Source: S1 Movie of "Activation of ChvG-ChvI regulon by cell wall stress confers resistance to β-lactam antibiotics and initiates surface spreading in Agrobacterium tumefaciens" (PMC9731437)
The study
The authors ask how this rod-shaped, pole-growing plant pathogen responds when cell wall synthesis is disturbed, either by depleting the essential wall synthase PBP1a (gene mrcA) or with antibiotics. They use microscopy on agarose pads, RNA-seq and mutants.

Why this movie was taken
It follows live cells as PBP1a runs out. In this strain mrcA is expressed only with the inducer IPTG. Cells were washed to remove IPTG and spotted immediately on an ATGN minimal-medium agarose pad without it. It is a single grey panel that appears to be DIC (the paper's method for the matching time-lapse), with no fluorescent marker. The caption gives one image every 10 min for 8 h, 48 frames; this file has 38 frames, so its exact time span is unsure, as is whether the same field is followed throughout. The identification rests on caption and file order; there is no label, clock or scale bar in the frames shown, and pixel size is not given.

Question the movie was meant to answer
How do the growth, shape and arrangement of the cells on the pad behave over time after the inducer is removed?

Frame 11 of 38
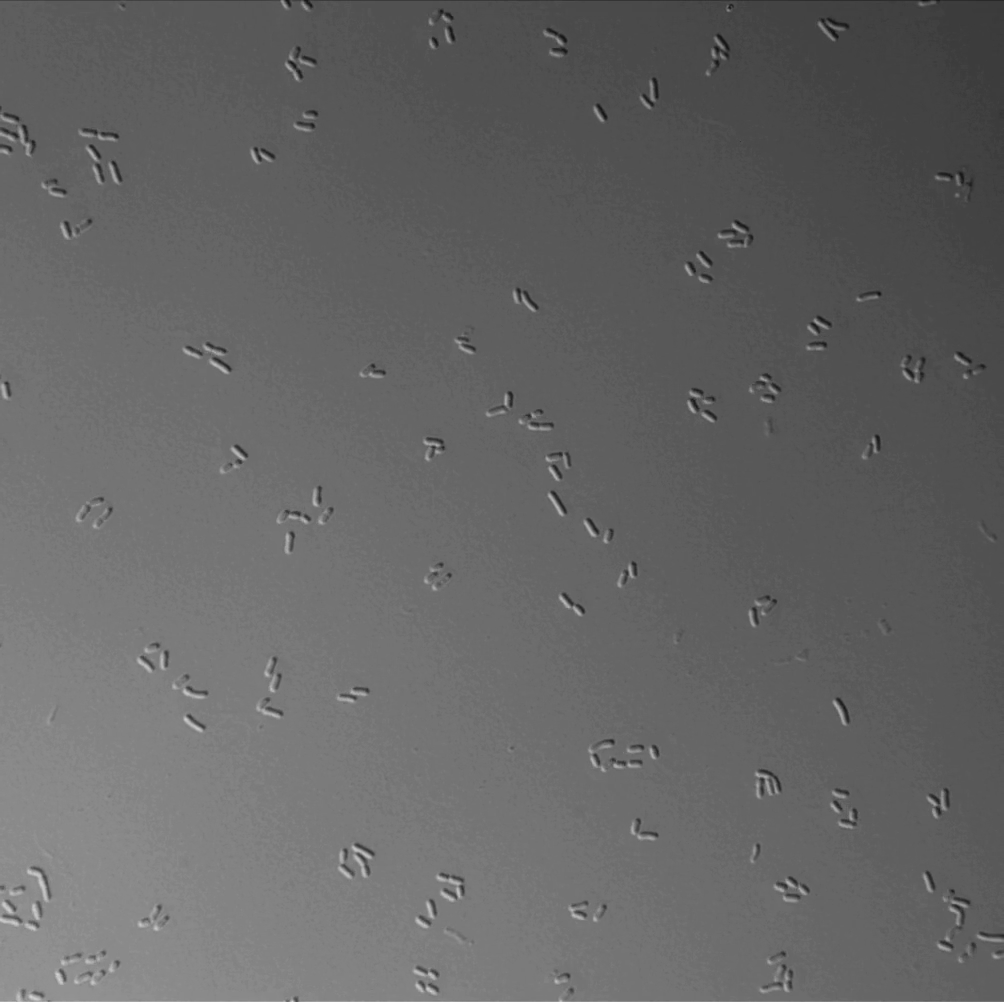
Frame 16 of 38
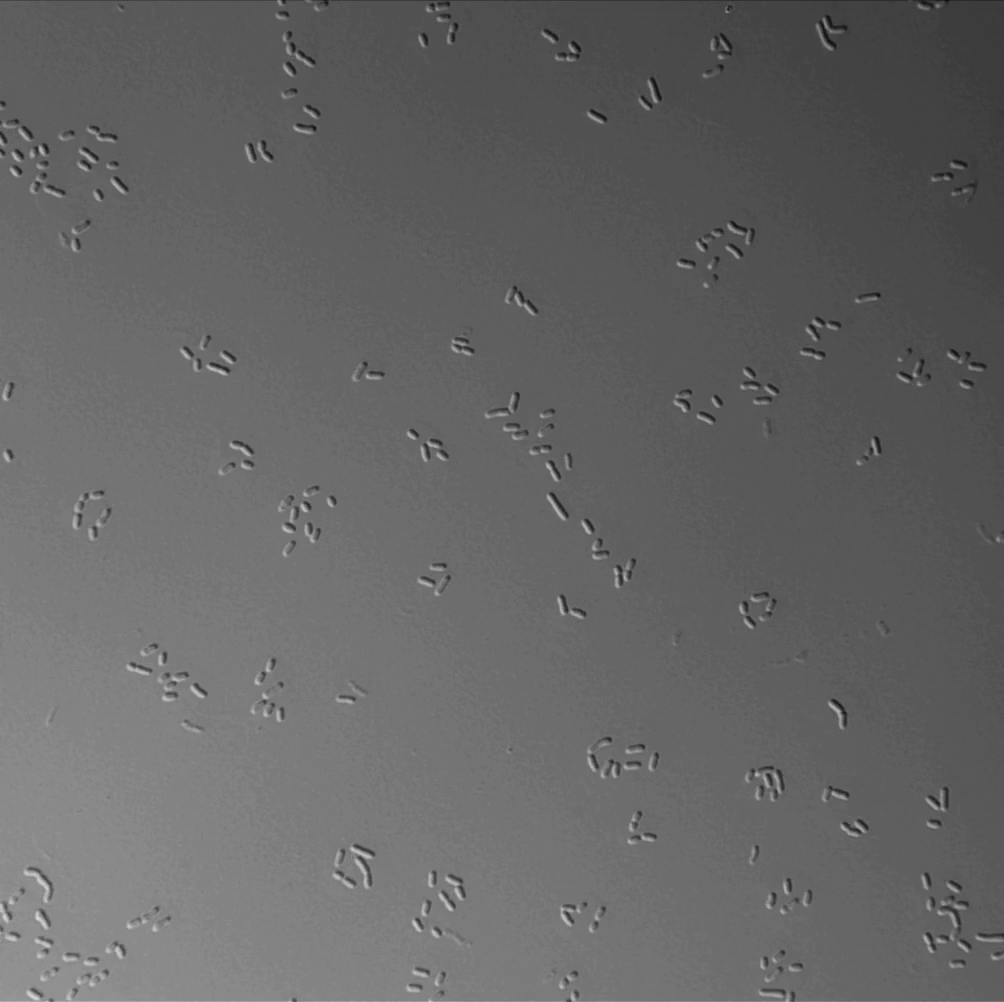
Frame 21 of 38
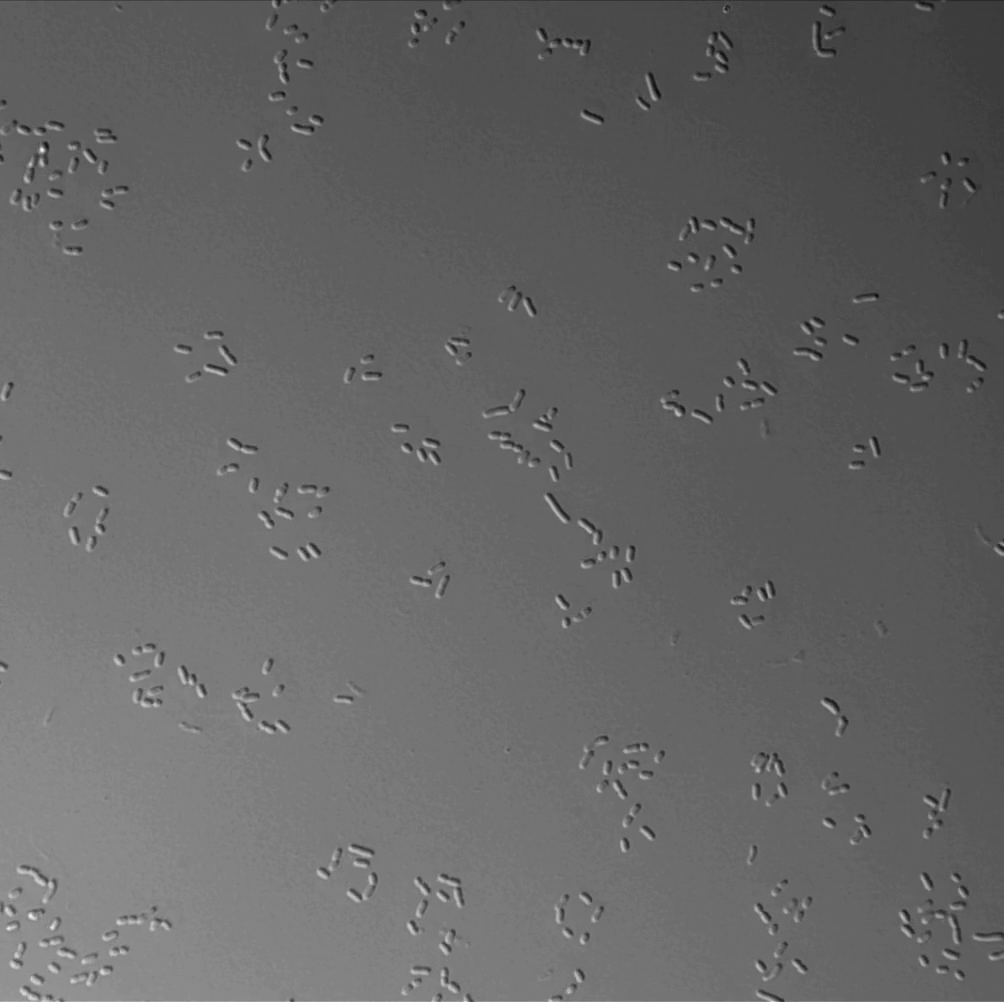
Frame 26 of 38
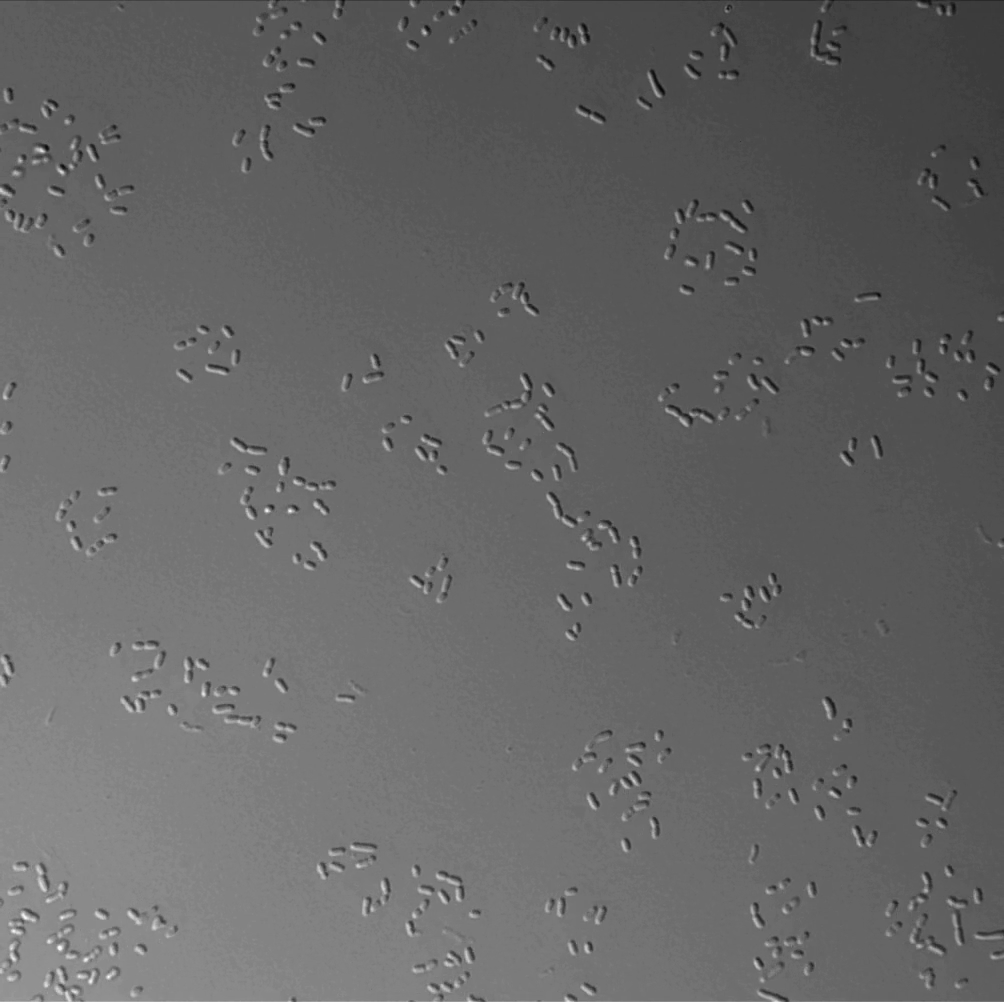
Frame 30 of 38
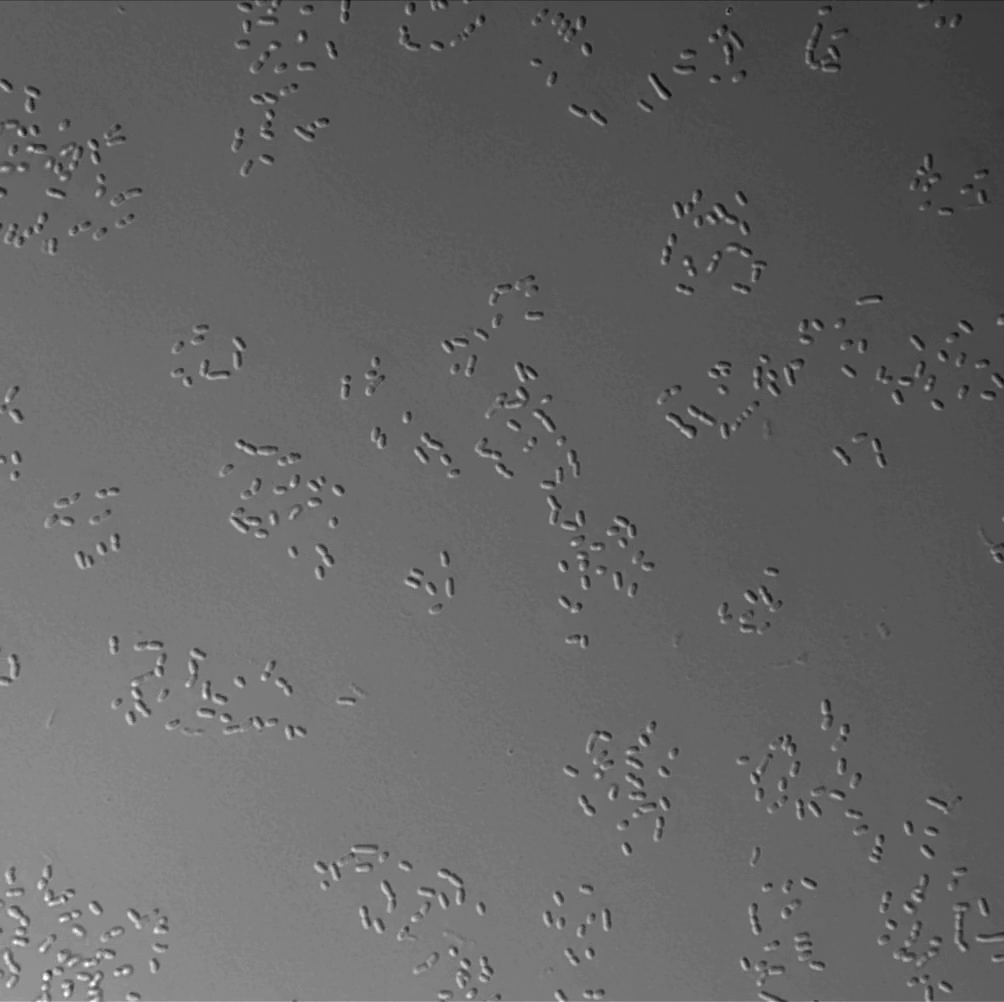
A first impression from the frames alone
Daughters keep moving apart after contact is lost, giving loose, fairly evenly spaced patches. Seen: sisters pivot, open gaps and keep separating across bare agarose. Patches stay sparse as they gain cells, rings later fill in, and merging patches still do not pack. Cells stay near their lineage and move in small steps. Established: polar growth pushes only cells that touch, and free swimming would scatter lineages. Inference: something fills or acts across the gaps, such as hydrated polysaccharide (perhaps succinoglycan), a thin fluid layer or surfactant. If each cell makes its share of material, patch area should rise roughly in proportion to cell number. There is no inducer-replete control here.

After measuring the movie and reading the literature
Wall-starved daughter cells drift apart without touching
In this one movie of a plant pathogen running out of a key wall-building enzyme, related cells keep moving apart across visible gaps instead of packing together, which the source paper already reports as surface spreading that needs the slimy sugar polymer succinoglycan.

Agrobacterium normally forms tight pavements on agarose because growing rods shove the neighbours they touch. In this movie, as PBP1a runs out, the pavement does not form. Sisters pivot, lose contact and keep going.

What cannot be tested here: the cause. The movie has no stain, bead, mutant or inducer control, and the only other movie, S2, shows cells that stop before separate daughters appear.

What can be tested: whether separation needs touch. I tracked cells after removing stage drift, leaving out frame 38, another field. I kept only same-lineage pairs in which both cells lay at least 8 px, about one cell width, from every other detected cell. Distance grew in 1079 of 1379 steps, averaging 1.29 px per frame (95% CI 1.17-1.41), against 0.13 when displacements were shuffled; 62 of 64 lineages had positive means. The rate did not weaken with gap. Different lineages at the same gaps showed no net change, 192 of 396 steps. Clear separation begins at about frame 9.

Some measurements went against the wider reading. Two-cell patches, the cleanest case, gave only 14 same-lineage steps (12 positive) and a slower 0.54 px per frame. One class of different-lineage pairs separated at 0.97 px per frame. Cells are farther apart than random non-overlapping placement but no more regular, so 'evenly spaced' is half right. Patches do thin to 0.11-0.25 fill in 9 of 9 tracked, but hull area was not proportional to cell number. Outward speed rises with radius, yet equally for cells near neighbours, so it does not identify swelling.

The reader's inference, something filling the gaps and perhaps succinoglycan, is the source paper's conclusion. Its text describes confined spreading and cites this movie. Fig 1C is cropped from this field, the upper-right patch, beside a packing +IPTG series. Fig 4 shows that depleted cells without flagella or T6SS still spread, that stained succinoglycan marks the spread area, and that deleting exoA restores packing. S. meliloti spreads too, cefsulodin imitates it, and depleted cells fail to pellet.

Swelling or volume exclusion is my preferred force, with lubrication close behind. Matrix osmotic swelling is known in V. cholerae; the S. meliloti spreading in PMC3418255 needs flagella and so differs.

One caution: the movie caption says cells were spotted immediately, but Fig 1C, from the same field, says four hours of prior depletion. I infer that the legend is right, since it fits the text's six-hour onset.

The observation is real and the interpretation sound, but both are in the source paper; only the kinematics add anything.

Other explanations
Contact pushing as the only cause: <5%; cells at least 8 px from everything still separate (1079 of 1379 steps). It does contribute at division and in chains. An undetected faint cell or bridge cannot be wholly excluded. 
Flagellar swimming: <2%; lineages stay confined and depleted Δrem cells still spread. 
Drift or registration error: <1%; shuffled null 0.13 against 1.29, different-lineage pairs -0.06. 
Lubrication or a thin fluid film made with or by succinoglycan: about 35%; nothing measured here excludes it. 
Type VI secretion, or short cell shape alone: <3%; depleted ΔT6SSpro cells still spread and depleted ΔexoA cells pack.

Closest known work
PMC9731437 (opened; the source, and the nearest): same strain, same movie; reports the spreading and its dependence on succinoglycan. Left over: single-cell kinematics only. 
PMC5569112 (opened in passages): V. cholerae matrix osmotic pressure physically swells and expands biofilms; same candidate force, but whole colonies, another organism and polymer. 
PMC3418255 (opened in passages): S. meliloti spreading on soft agar needs flagella and exopolysaccharide II and is called distinct from sliding; differs, since spreading here is flagella-independent and succinoglycan-linked. 
The source's reference 31 (entropy-driven S. meliloti spreading with succinoglycan overproduction) is the nearest mechanism; my title search did not return it, so it is known only through the source's citation.

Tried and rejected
Energy-threshold segmentation merged neighbours and was dropped. 'Mutual nearest' pairs seemed to show repulsion vanishing beyond 18 px and reversing beyond 25 px (-0.28); once lineages were separated, same-lineage pairs showed no fall with gap. Two-cell-only patches are too few to stand alone. Radius-dependent outward speed was first taken as a sign of swelling; near-neighbour cells give the same profile and contact growth would too, so it is withdrawn as mechanism evidence. Spacing is not more regular than random. A non-growing bystander failed as a tracer because the patch never came close.

